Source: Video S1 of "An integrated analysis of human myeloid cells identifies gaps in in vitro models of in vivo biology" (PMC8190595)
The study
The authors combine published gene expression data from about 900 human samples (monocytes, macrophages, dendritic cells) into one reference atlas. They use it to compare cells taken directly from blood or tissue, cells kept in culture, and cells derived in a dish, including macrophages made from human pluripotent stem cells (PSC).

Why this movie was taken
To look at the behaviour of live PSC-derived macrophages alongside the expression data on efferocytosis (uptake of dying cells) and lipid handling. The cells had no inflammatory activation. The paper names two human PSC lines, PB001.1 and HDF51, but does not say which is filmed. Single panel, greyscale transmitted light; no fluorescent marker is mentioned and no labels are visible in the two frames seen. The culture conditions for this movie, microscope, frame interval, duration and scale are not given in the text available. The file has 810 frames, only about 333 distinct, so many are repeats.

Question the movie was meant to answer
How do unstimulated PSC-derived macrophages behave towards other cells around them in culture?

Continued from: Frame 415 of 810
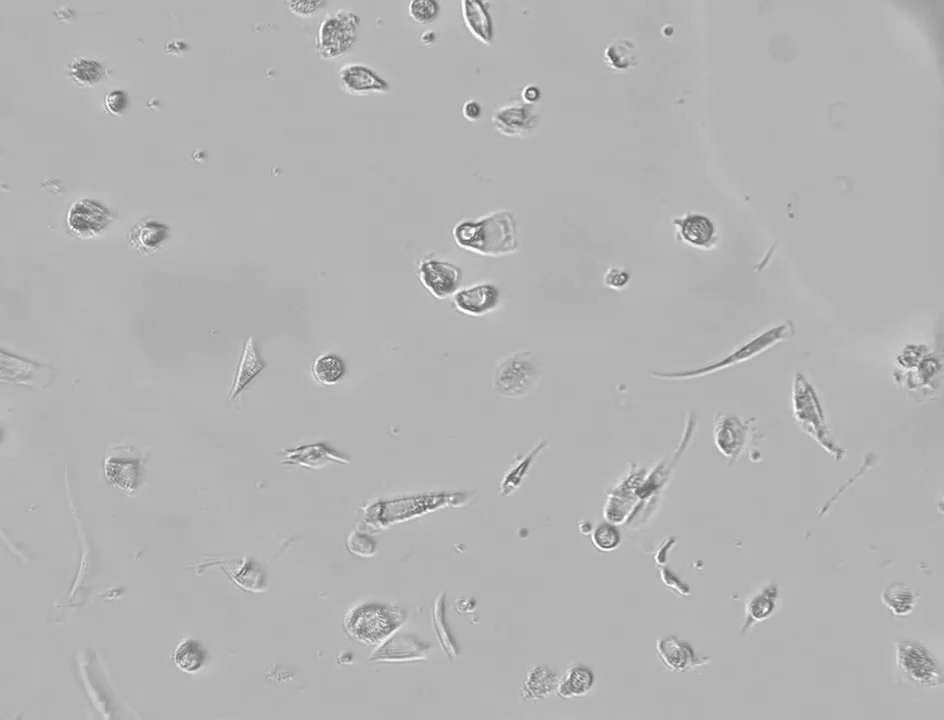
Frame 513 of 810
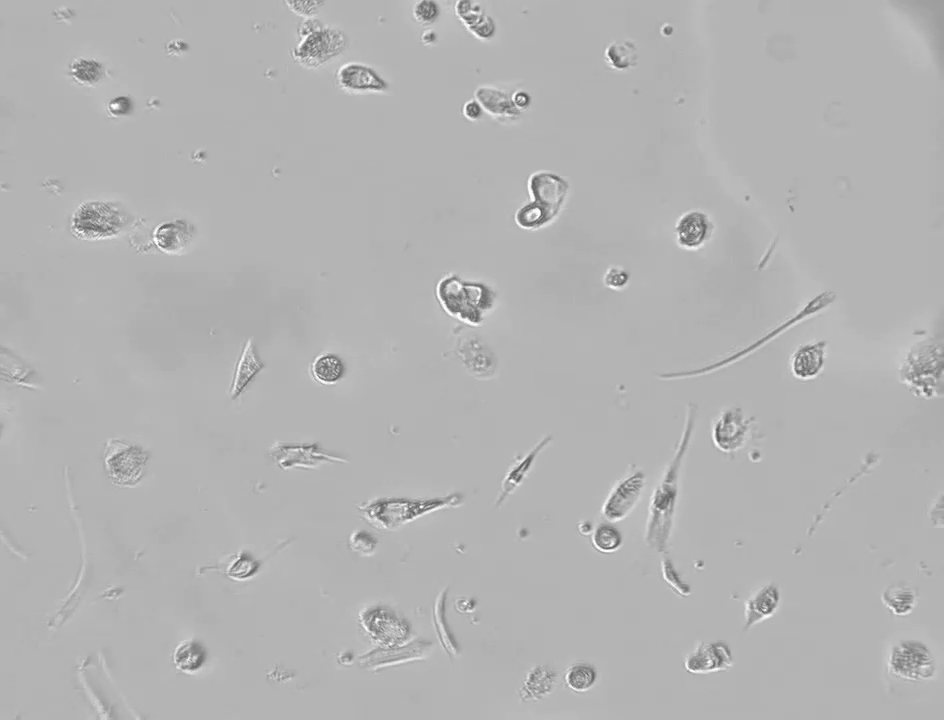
The newly arrowed macrophage gives the strongest sign of uptake so far. It separates from its overlapped neighbour, leaving both intact, and stretches with its tail anchored toward two small curved rods, probably cell fragments, that have lain in place since the start. Within about ten frames the nearer rod loses its sharp edge, turns granular and breaks into bits, the nearest of them at the macrophage's tip. Its site is then bare with the tip short of it, so it was not merely covered. The farther rod starts to turn granular. A very thin lamella wrapping and pulling in the rod would explain this, as macrophages do with corpses in fly embryos (PMC7262594); a rod that simply fell apart is the main alternative. Most of the stillness around the arrow is repeated frames.

The previously arrowed macrophage moves away from the touching pair and bends into two lobes, its rounded compartment carried in one. The pair has pressed into one compact mass, an early wrapping or just overlap. The faint granular disc shifts toward them while its neighbours stay put, which favours a flattened, living cell over lysis, though a drifting ghost is possible.

A long-tailed macrophage advances while its tail tip holds, thinning under tension. The flat macrophage still carries one round body at its tip and now also touches the one it dropped earlier.

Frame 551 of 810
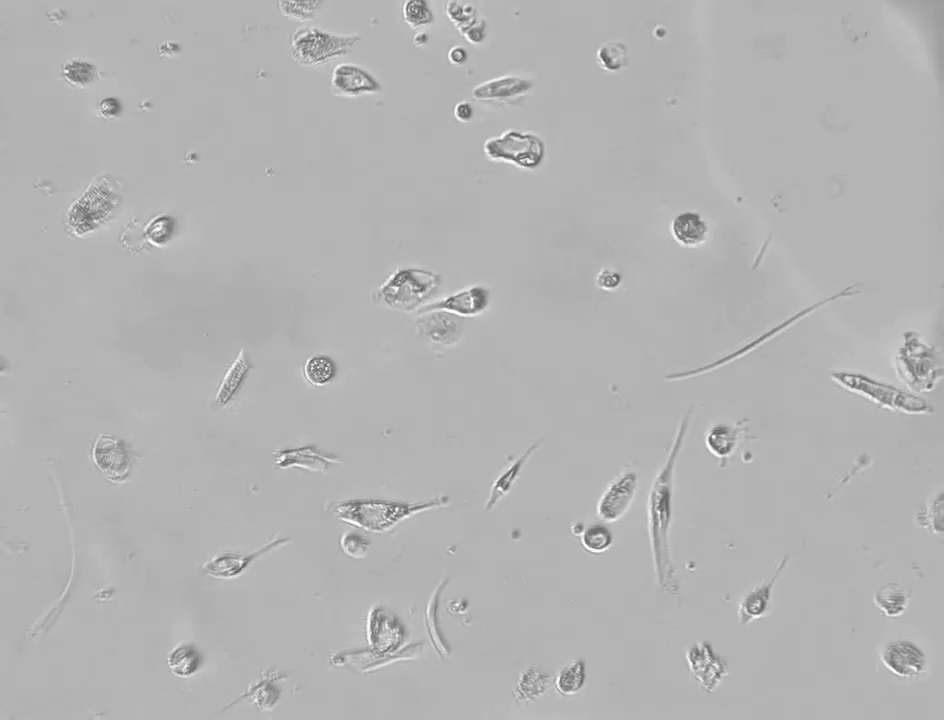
Debris gives the best uptake candidates. Just after its neighbour vanished, the second rod beside the second arrowed macrophage turns granular, straightens and loses its outline within a few frames, while the cell's end becomes a smooth taper with a granular tip in its place. This repeats the first loss and makes uptake likelier than chance breakup, though this site is not yet exposed. A small macrophage extends a process onto the beaded strand, forming a continuous thread, then shortens; the nearer half of the strand is gone. It probably pulled in or ate this remnant, though tension could have snapped it. No closed cup or phagosome is resolved.

Round bodies fare differently. The flat macrophage finally loses the body it carried, which ends up well clear of it, so it was held on the surface and never engulfed. A small round cell also leaves the side of its oval neighbour uneaten. The pressed-together pair separates, both intact, so my suggestion of early wrapping was wrong. One flattens into a ragged sheet, while its partner becomes pear-shaped, with a tapered tail toward the faint granular disc.

A round macrophage stretches into a spindle and rounds up again, a rapid full shape cycle. Another elongates and crawls to a ragged cell. The first arrowed cell moves on, its compartment now less distinct.

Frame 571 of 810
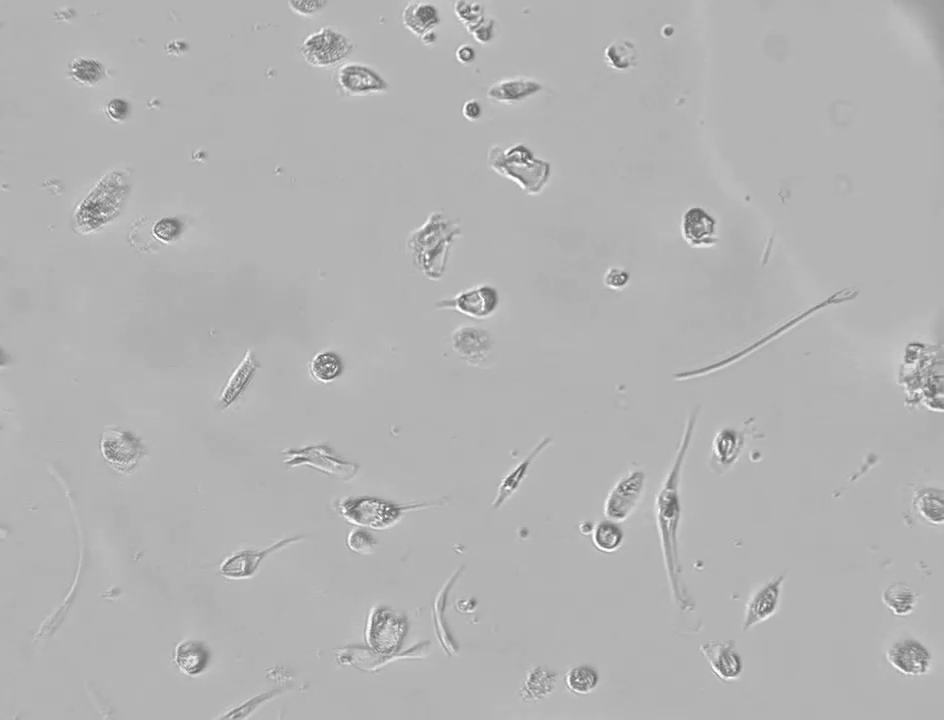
The macrophages keep breaking contact and reshaping, again without clear engulfment. The formerly touching pair now parts fully: the ragged member crawls off as a ruffled sheet, while its pear-shaped partner keeps only a short tail, shortened probably by contraction once adhesion gave way. The faint disc beside it shifts and changes outline, which further favours a living, flattened cell over a ghost.

At the edge of the field, the elongated macrophage abruptly shortens against the ragged cell, and the two become a mass of shifting lobes that briefly puts out a small body. This could be tight overlap or wrapping; nothing shows which cell, if either, is being taken up.

The first arrowed macrophage bends into two lobes, then opens an angular lamella. Another round one deforms and re-rounds repeatedly in place, so actin turnover is fast without travel. The small macrophage near the lower edge stretches into a spindle and moves off, leaving faint residue. Fragments beside a round cell, and the remaining beaded strand, stay uneaten, so nearby debris is not automatically cleared.

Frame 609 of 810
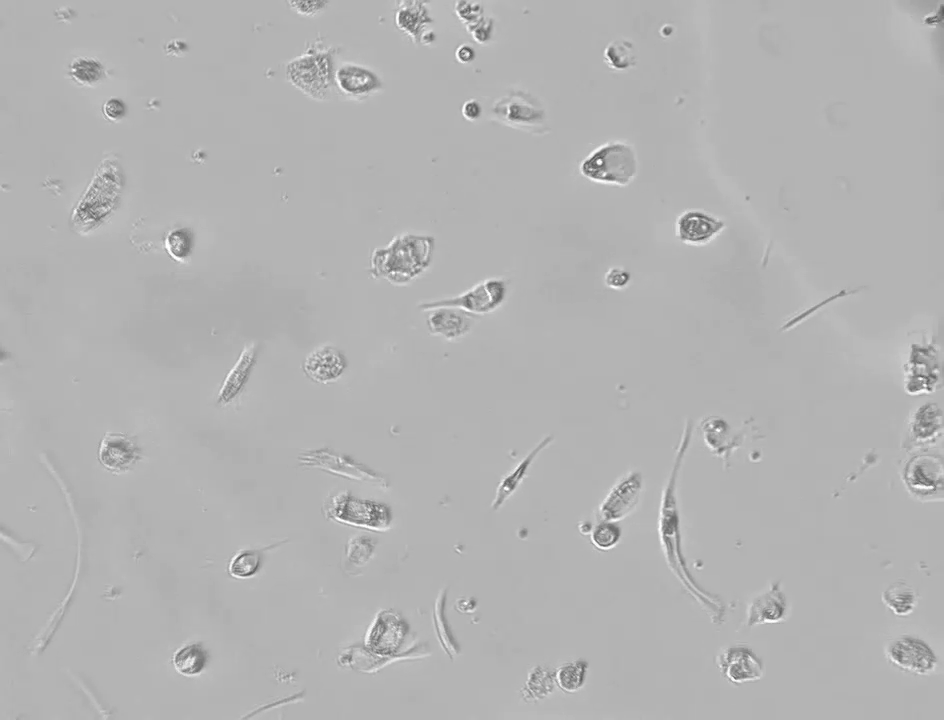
The first arrowed macrophage now crawls with a settled polarity: it replaces its lobes with a broad, clear lamella facing open space, and its granular body and vesicles trail behind as it advances steadily. Actin assembly has probably consolidated into one front while contraction keeps the rear short.

The faint disc moves up beside the pear-shaped cell's lengthening tail, parts and touches again, and gains texture; my lysis idea now looks wrong. The ragged macrophage brushes that tail and ruffles away, so contact again ends without uptake. The spindle beside a dark round cell flattens into a thin sheet, leaving its neighbour intact.

The long rod-like cell gathers material toward one end, draws in its far tail and shrinks to a thin remnant, with no eater visible; it may be contracting or losing cytoplasm. The tailed macrophage abruptly withdraws its tail, rounds, then becomes barrel-shaped. The second arrowed cell curves its granular end toward another macrophage as that one spreads.

At the field's edge, another distinct cell appears below the lobed mass, either separating from it or crawling in.

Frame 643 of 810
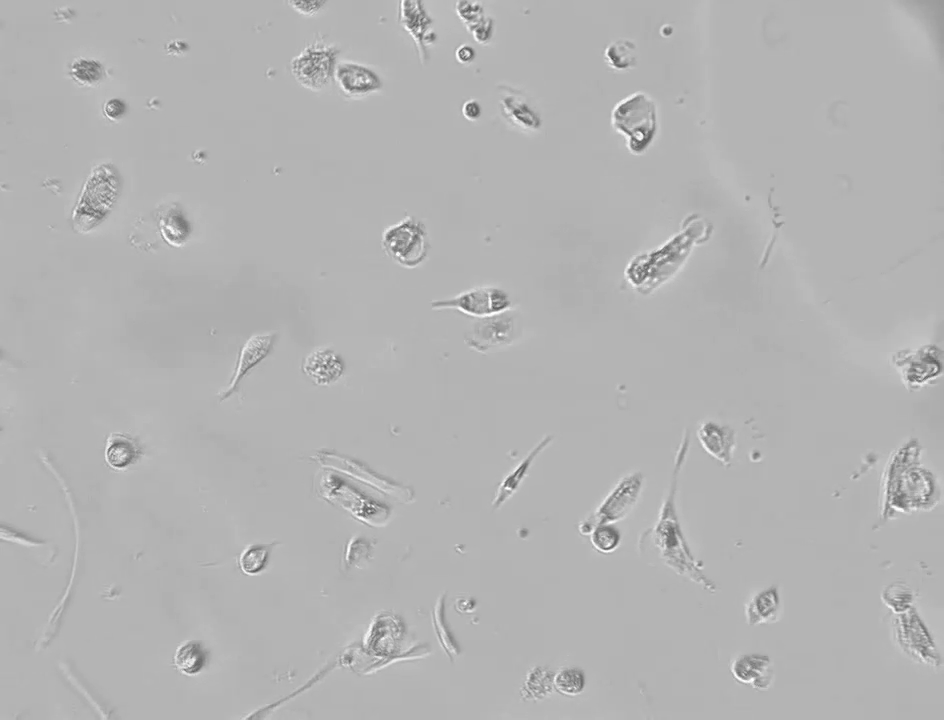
A new uptake candidate forms at the field's edge: the granular macrophage beside a clear round cell flattens, drives a process over it and settles as an angular sheet with the round outline still visible inside its own. This could be an engulfing cup or a lamella crossing over or under an intact cell.

The shrinking rod, meanwhile, shortens to a stub and fades to a bare trace with no macrophage beside it. Retraction into a neighbour or engulfment is therefore unlikely; it probably lost its contents, lifted out of focus or detached.

The second arrowed cell abandons its curve toward its neighbour, spreading its granular end into a broad, ragged sheet while its opposite tail stays anchored. The first arrowed cell's polarity was less settled than I said: it pivots, folds and crawls on with its bright compartment now at the rear. Nearby, another macrophage rounds up, then quickly elongates behind a clear lobe, as in polarised crawling. The faint disc slides along its tailed partner, again behaving like a living cell.

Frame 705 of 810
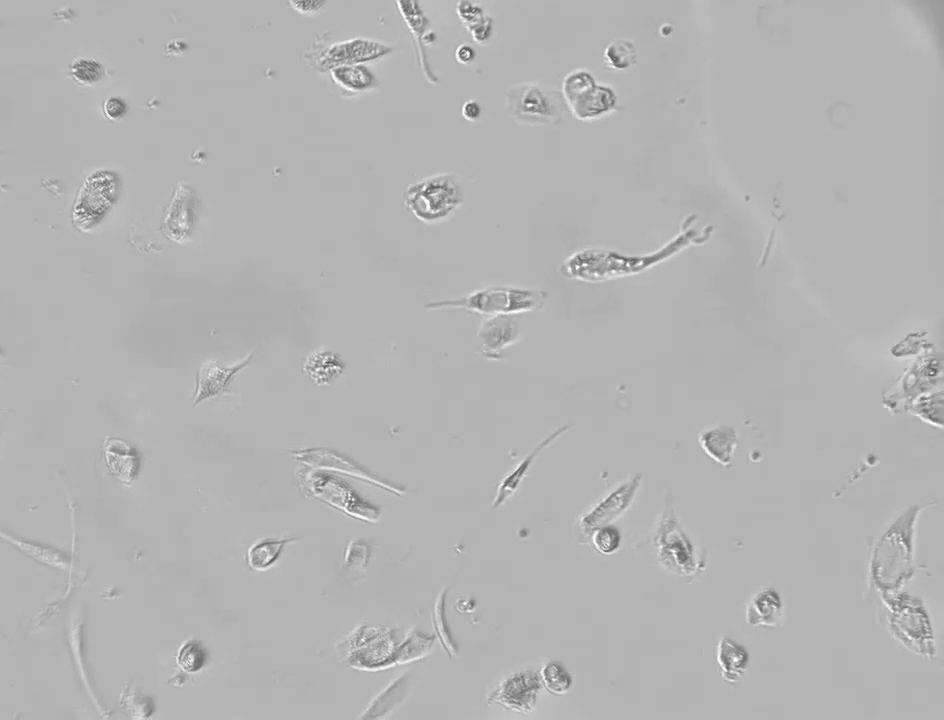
The macrophages undo one uptake candidate and supply another. At the field's edge, the granular macrophage draws out into a spindle and crawls off toward the lobed mass, leaving its clear partner to spread into an angular sheet. My possible cup was therefore overlap.

Near the lower edge, another macrophage crawls in, rounds beside the round cell and climbs onto the knobbly body that had lain there. It then shifts, taking the knobbly material with it as a cap at its margin while the round cell stays distinct. The body, a plausible dying cell, has been picked up, but whether it is being enclosed or merely sticks to the surface is unclear.

I misread the clear lobe on the elongating macrophage as its front: it stays fixed while the granular body crawls away, drawing a thin neck that ends in a fork. It is probably an anchored rear that adhesions have not released. By contrast, the second arrowed cell gradually pulls in its long tail and compacts.

The first arrowed cell crawls up to a round granular body and touches it, then fans out, turns away toward a small, flattening cell and bends into two lobes, leaving both neighbours intact.

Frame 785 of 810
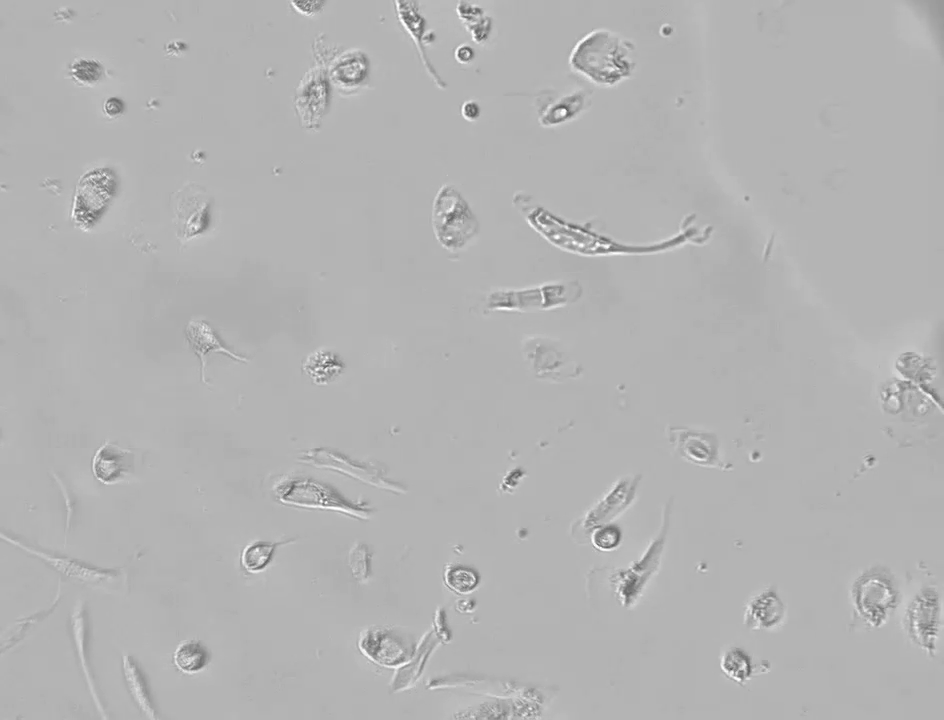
The first arrowed macrophage tries the round granular body again, and this is more than a touch. It leaves the small flattening cell intact, then crawls onto the body, which had kept its place for many frames. The body lies in a notch between two lobes as the macrophage turns ragged over it, and its dark rim breaks up. At the end a faint round outline still shows at the cell's margin, so the body is covered, or perhaps nibbled, rather than clearly swallowed. An actin-driven cup around a dying cell could begin this way.

Near the lower edge, the round cell crawls away intact and the granular macrophage goes the other way. It first keeps a knobbly shoulder on its flank, then stretches and rounds, and later a knobbly mass shows beside it again. That weakens the case for uptake and favours a body stuck to the surface, though it could be the cell's own ruffled edge.

The fork-tailed macrophage shortens, then stretches away with a clear lobe leading while the fork holds, confirming an anchored rear. A thin spindle recoils abruptly into a small dark body, leaving beaded residue, probably retraction or breakup. The faint disc separates from its partner, which withdraws its tail.

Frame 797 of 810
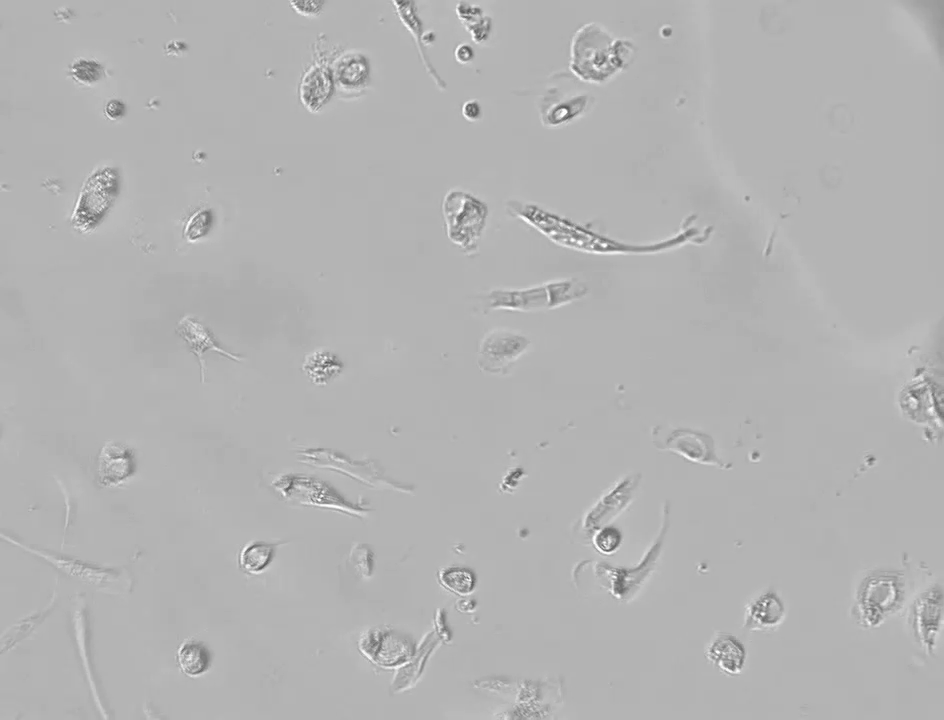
The macrophages continue to probe one another and part. A smooth oval cell throws a process across the gap to the leading end of the fork-tailed macrophage, briefly touches it, then quickly withdraws into a ragged, compact body. Both stay intact, so this looks like contact sampling rather than feeding. The fork still holds while the opposite end tapers from a lobe to a point, so the anchor outlasts a change at the front.

The faint disc crawls sideways near its former partner without touching it and gathers into a textured oval, which further supports a living cell. A dark granular macrophage near the lower edge draws in its side process, lengthens as it moves, then rounds, completing another fast shape cycle. A tailed cell sweeps out a curved lamella, yet the neighbouring round cell stays distinct.

Near the upper edge, the first arrowed macrophage draws back and rounds up, and the body it had covered comes into view again as a round lobe at its margin, exactly where it lay before. It was therefore covered and not swallowed whole. The lobe is paler than the body was, so a partial bite or loss of contents remains possible. No new uptake is evident.

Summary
Unstimulated PSC-derived macrophages alternate between adhesive spreading, contraction and crawling, repeatedly sampling neighbours. Actin assembly probably drives their lamellae, while myosin contraction pulls in rears whose adhesions fail late. Times are frame numbers, because the real interval is unknown and many frames repeat.

Contraction dominated early (frames 1–69): fan-shaped and tailed cells rounded up, and the area covered by cells fell by about a fifth after frame 5. By frames 133–189 many had re-spread along new axes and much of that area was regained, so rounding was largely reversible, and cycling continued to the end. From frame 321 contacts formed and broke: a touching pair parted by 571, and the flat macrophage released its round body between 531 and 549. Between 485 and 523 two small rod-like fragments at the tip of the second arrowed macrophage lost their outlines one after the other. The first site was bare by 507, and at 797 both are empty, which favours uptake, though breakup is possible.

The first arrowed macrophage covered a granular body by 785, but at 797 that body shows again in its original place.

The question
The movie answers partly. Without stimulation these macrophages are motile and actively probe others, but contact usually ends with both cells intact (frames 189, 241, 571, 797). Several small round bodies remain uneaten from frame 1 to 797. Apparent engulfments at frames 241, 357, 643 and 785 were later undone, and a small particle was handled and dropped twice (69, 155).

Uptake is most plausible for the two rods (485–523), and possible for half of a beaded strand (513–551). A knobbly body near the lower edge was picked up (681–701) but seemed to stay on the surface. No closed cup or digestion is resolved, and no marker identifies prey as dying. Efferocytosis is therefore suggested, not proven, and lipid handling cannot be judged.

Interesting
1. Macrophages may clear small, fixed fragments more readily than round cells. Two rods vanished on contact, while round cells survived repeated touching. Exposed phosphatidylserine, size or "don't eat me" signals could decide this. Confidence is low to moderate. Test with annexin V, pH-sensitive dye on prey, and CD47 or phosphatidylserine blocking.

2. Rounding may reset polarity. Cells rounded, then extended along new axes (189, 357). I am confident about the shape cycling, less so about its function. The early contractions ran mostly one way, with the sharpest step between frames 3 and 5 as the field shifted, so handling stress is a real possibility there. Track F-actin and myosin in live cells, perturb ROCK, and film again after a settling period.

3. Crawling and retracting cells leave anchored tails, fragments and beaded remnants (97, 415, 705–797), and some thin cells disappear or fade away (189, 643). Shed material could feed or signal to neighbours. Retention of tails and shedding of pieces are clear; transfer is uncertain, and thin cells may be another type. Use sparse membrane labels, a macrophage marker and a viability dye, looking for labelled remnants inside unlabelled macrophages.

